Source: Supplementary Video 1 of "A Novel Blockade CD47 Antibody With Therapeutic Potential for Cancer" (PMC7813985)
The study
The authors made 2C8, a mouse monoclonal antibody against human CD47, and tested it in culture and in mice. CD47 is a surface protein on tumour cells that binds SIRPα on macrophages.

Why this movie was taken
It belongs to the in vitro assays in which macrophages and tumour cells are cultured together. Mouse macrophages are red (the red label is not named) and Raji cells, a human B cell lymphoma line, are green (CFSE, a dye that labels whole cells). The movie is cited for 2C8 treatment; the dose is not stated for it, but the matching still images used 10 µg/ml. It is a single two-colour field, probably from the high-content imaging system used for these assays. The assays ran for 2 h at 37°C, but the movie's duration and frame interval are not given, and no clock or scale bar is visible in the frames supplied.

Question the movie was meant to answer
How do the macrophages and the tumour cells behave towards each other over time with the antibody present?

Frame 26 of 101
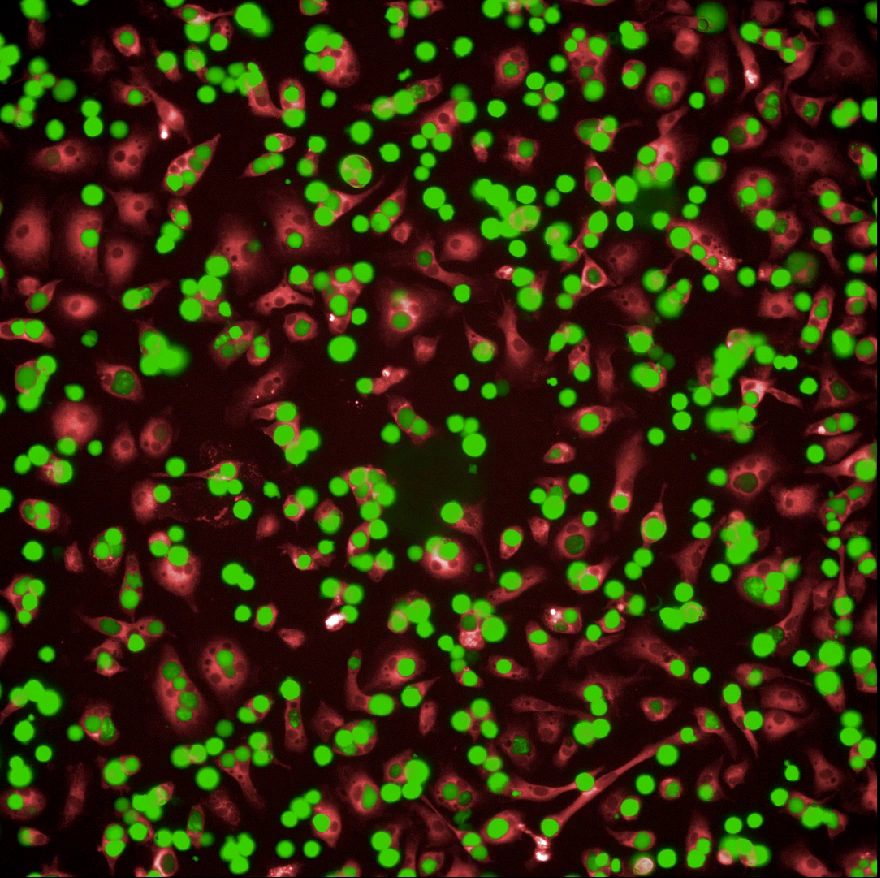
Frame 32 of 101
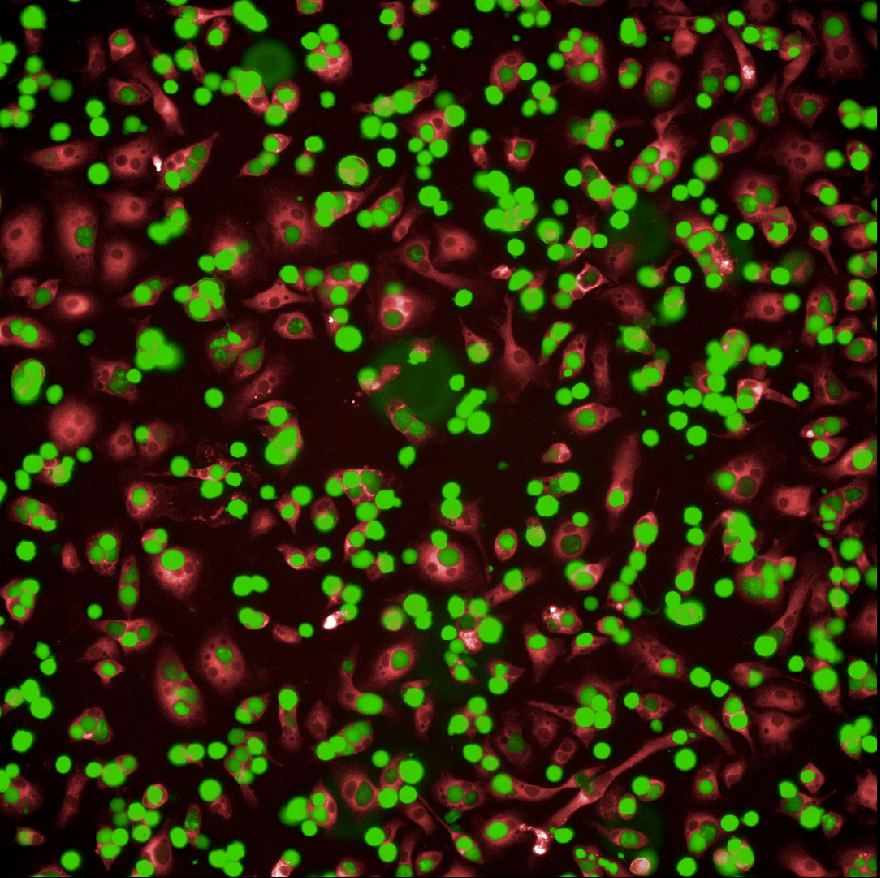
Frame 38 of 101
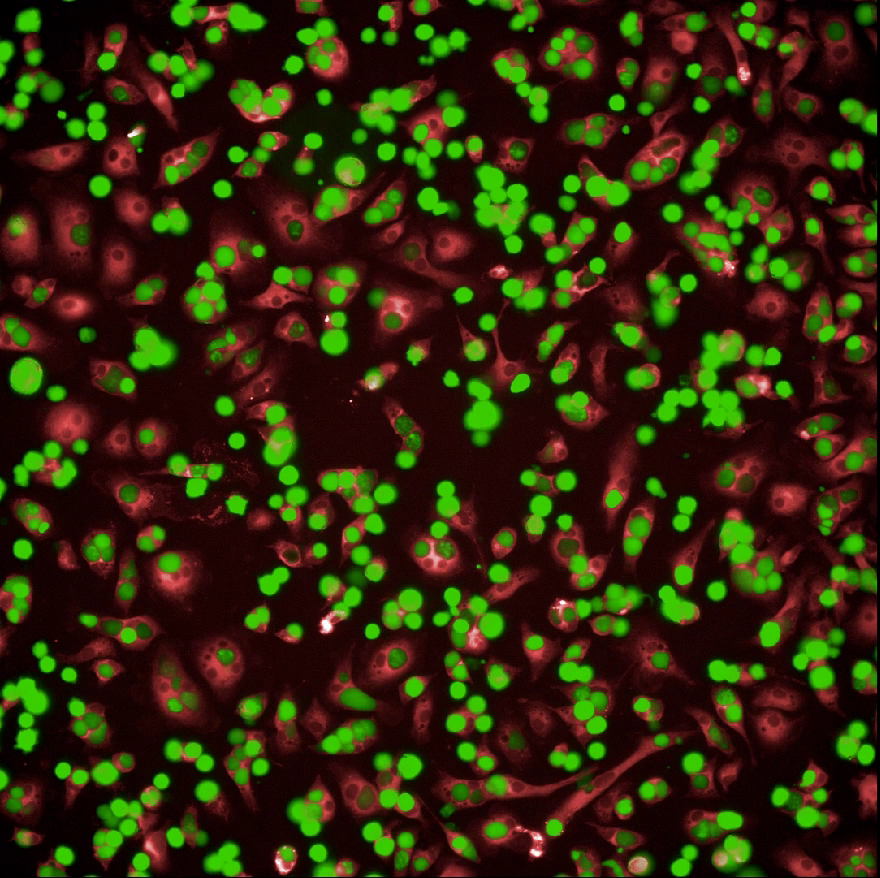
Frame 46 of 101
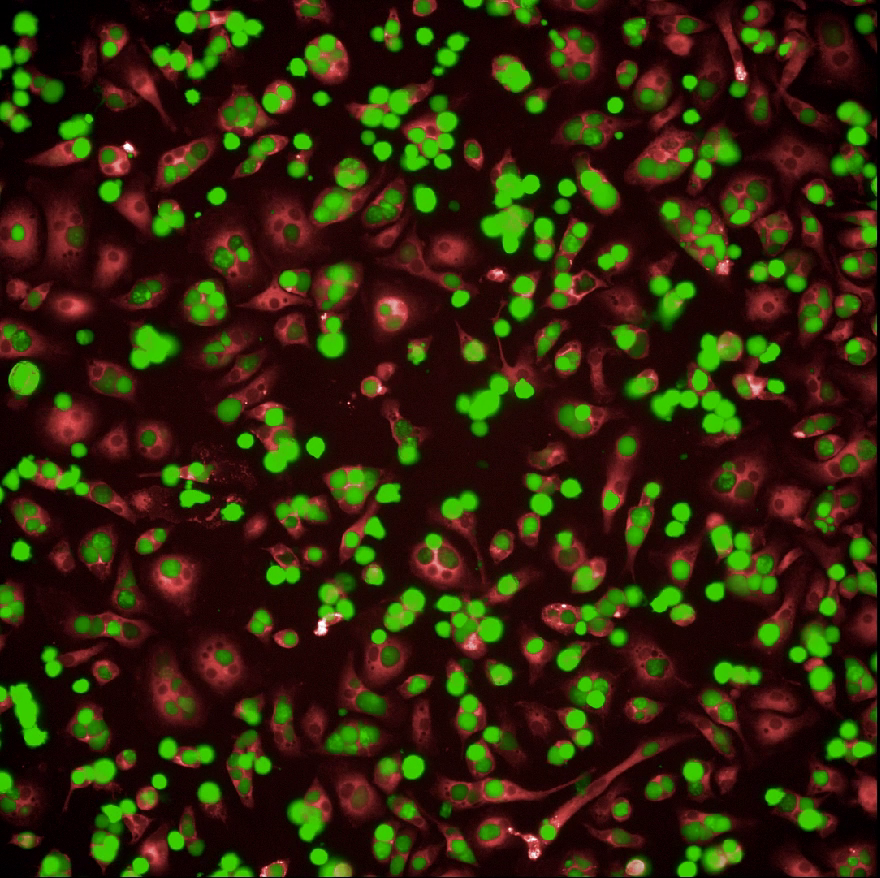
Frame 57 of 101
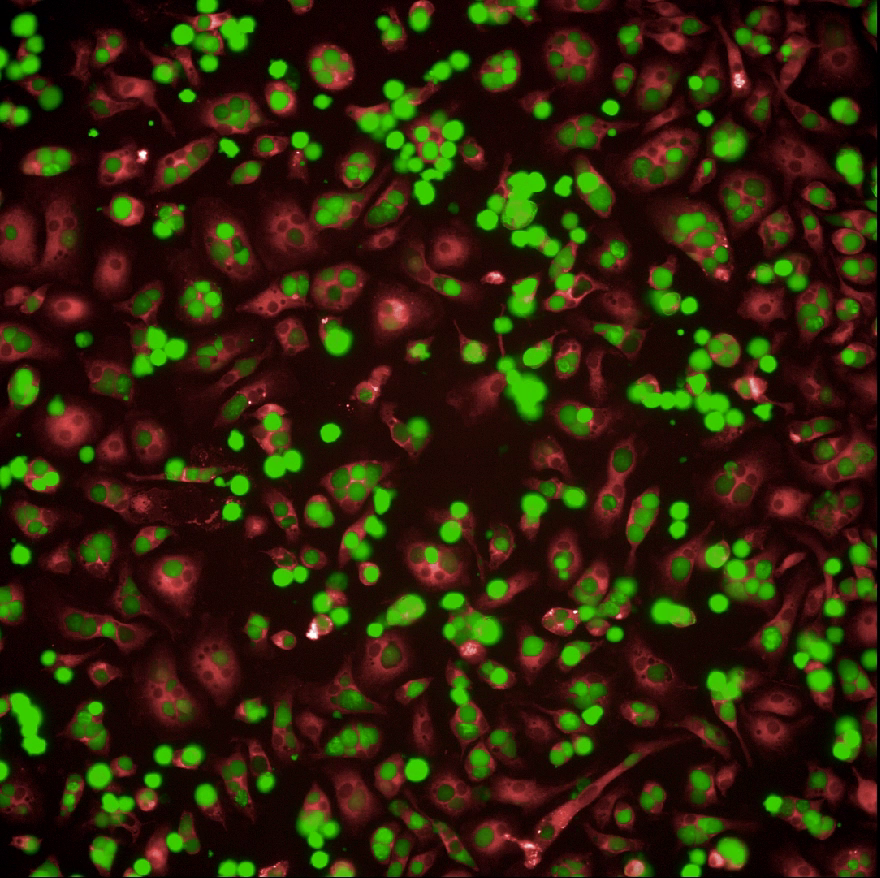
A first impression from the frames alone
Prey in heavily loaded macrophages seems to keep CFSE longer than prey in lightly loaded ones. Frames: the broad macrophage above centre takes one Raji cell by about frames 26-29, and that cell is already dim by about 34-37 and almost gone later. Macrophages packed with several Raji cells, some assembled by about frames 32-40, still hold clearly CFSE-positive prey at frame 100. Knowledge: phagosomes acidify by acquiring V-ATPase and fusing with endosomes and lysosomes, and fluorescein-type dyes dim in acid. Inference: several simultaneous phagosomes may share a limited supply of pumps, lysosomes or membrane, so each meal matures more slowly. This would turn 'how many eaten' and 'how fast processed' into a trade-off. Alternatives are later closure of the packed prey, several prey stacked in a taller cell, or broad and compact macrophages being different subsets.

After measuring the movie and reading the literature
Prey sharing a macrophage often fade less
In one movie, lymphoma cells eaten alone by a macrophage usually faded further than those sharing a macrophage with other prey, but the two groups overlap widely and the cause is untested.

What could not be tested comes first. The movie carries no pH signal, lysosome label or z-stack, bright prey are clipped by the display, closure of the phagosome cannot be seen, and no second treated movie exists. Cause is therefore open; only an association was measured.

With anti-CD47 antibody 2C8, mouse macrophages eat CFSE-labelled Raji cells and the eaten cells fade. In the main movie 211 of 322 bright-start tracks dimmed, against 17 of 258 in Video_2, so bleaching does not explain it.

Does sharing a macrophage matter? Thirty frames after leaving saturation, 11 of 38 lone prey remained above 100 grey levels, against 29 of 49 prey in macrophages holding three or more. Two separate sets of 54 prey agreed in direction: rho 0.45, then 0.31 when load was counted in a display hiding most brightness differences. Across 83 macrophage groups rho was 0.42. Overlap is wide. Most of the difference lies between one prey and more than one.

Several measurements went the other way. In sample 2, one prey against three or more gave p=0.052. An automatic count at saturation exit gave rho 0.17 for brightness and a non-significant 0.12 for the plateau. Removing prey with bright pixels nearby left a controlled rho of 0.12, p=0.21. The early drop did not clearly depend on load. The claim that crowded prey fade more slowly is thus narrowed to a tendency to level off higher.

The proposed rationing of pumps or lysosomes is not shown. Prey in one four-prey macrophage ended near 51, 149 and 17, and later meals were brighter in only 13 of 24 pairs. Shape matters: prey in broad macrophages were dimmer at matched load, though the two-prey comparison has one broad case. Crowding, thickness or vertical overlap is my leading explanation at about 40%. Against it, load survives control for shape and radius, and early radius did not predict the plateau. Subsets and counting bias also remain.

The paper does not report this: Figure 3 gives end-point images and rates, the text cites the movie for robust phagocytosis, and the supplement is a legend. The nearest opened paper is the Drosophila CharON study, where uptake outruns acidification and burden varies, but high burden eventually raised acidification. What is left as new is a weak association in one anti-CD47 movie. Ten searches found no match, which does not prove absence.

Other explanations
1. Shared limit on pumps, lysosomes or membrane (first reader), about 20%. For: one-to-more step in both samples, survives shape control. Against: prey in one macrophage end at about 51, 149 and 17; later meals not brighter in 24 neighbouring pairs (13 of 24 at +30, p=0.49; at +10 only 8 of 24, p=0.13); early drop not clearly load-dependent; little graded rise above two prey. No pH or lysosome test possible here.
2. Macrophage subsets (greedy cells process less), about 20%. For: shape differences. Against: trend present in compact (0.59) and broad (0.70) cells in sample 1. No subset marker.
3. Counting or tracking bias, about 15%. For: the automatic count at exit gives a weaker effect. Against: sample 2, counted at +0/+6, still shows it. The dimmest lone prey leave tracking first, which would shrink rather than create the difference.
4. Lateral glow: unlikely. Isolated in-macrophage prey fall from 133 to 0.3 at about 14 px; saturated free cells give about 3-7 at 14-20 px. Vertical overlap is not excluded.
5. Bleaching or drift as cause of dimming: excluded; Video_2 detections keep a median of 198 at frame 100.
6. Late exit: prey leaving saturation later are somewhat brighter (automatic rho 0.24-0.27), but controlling for it leaves load at 0.47 and 0.29. Late closure itself is untested.

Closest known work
Nearest: PMC7612538 (opened in passages), Drosophila CharON reporter. Same: very unequal corpse burden, uptake outrunning acidification, overburdened macrophages compromised in clearing wound debris. Differs: apoptotic corpses in vivo, a true pH sensor, and high burden eventually increased acidification, opposite to the proposed mechanism. Left as new: only the weak association between prey number and residual CFSE level in mouse macrophages eating Raji cells in an anti-CD47 movie.
PMC13111440 (opened in passages): finite capacity for further uptake after antibody-coated lymphocyte meals; not the fading of each meal.
PMC4622648 (opened in passages): one macrophage eats five Daudi cells in about 15 min; nothing on prey fading by load in the passages read.
PMC12377716 (opened in passages): Stx2 loss raises uptake and impairs acidification; a gene perturbation, not load.
PMC7984381: word search returned only references.
Ten searches surfaced no paper relating prey fluorescence decay to prey number in such cultures.

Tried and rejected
Bleaching and lateral glow rejected. Meal order: no effect in 24 pairs. Unmixing artefact: same result in raw green. Log-slope: no load effect; decay levels off, so this fit is a poor summary. Automatic area proxy: nothing, but it merges touching cells. Already-dim neighbours: weak, rho 0.14, p=0.04 at +30 only. Within-macrophage variance was not obtained because the script failed, so none is claimed. Scripts also failed in checks and, after its main results, 15.

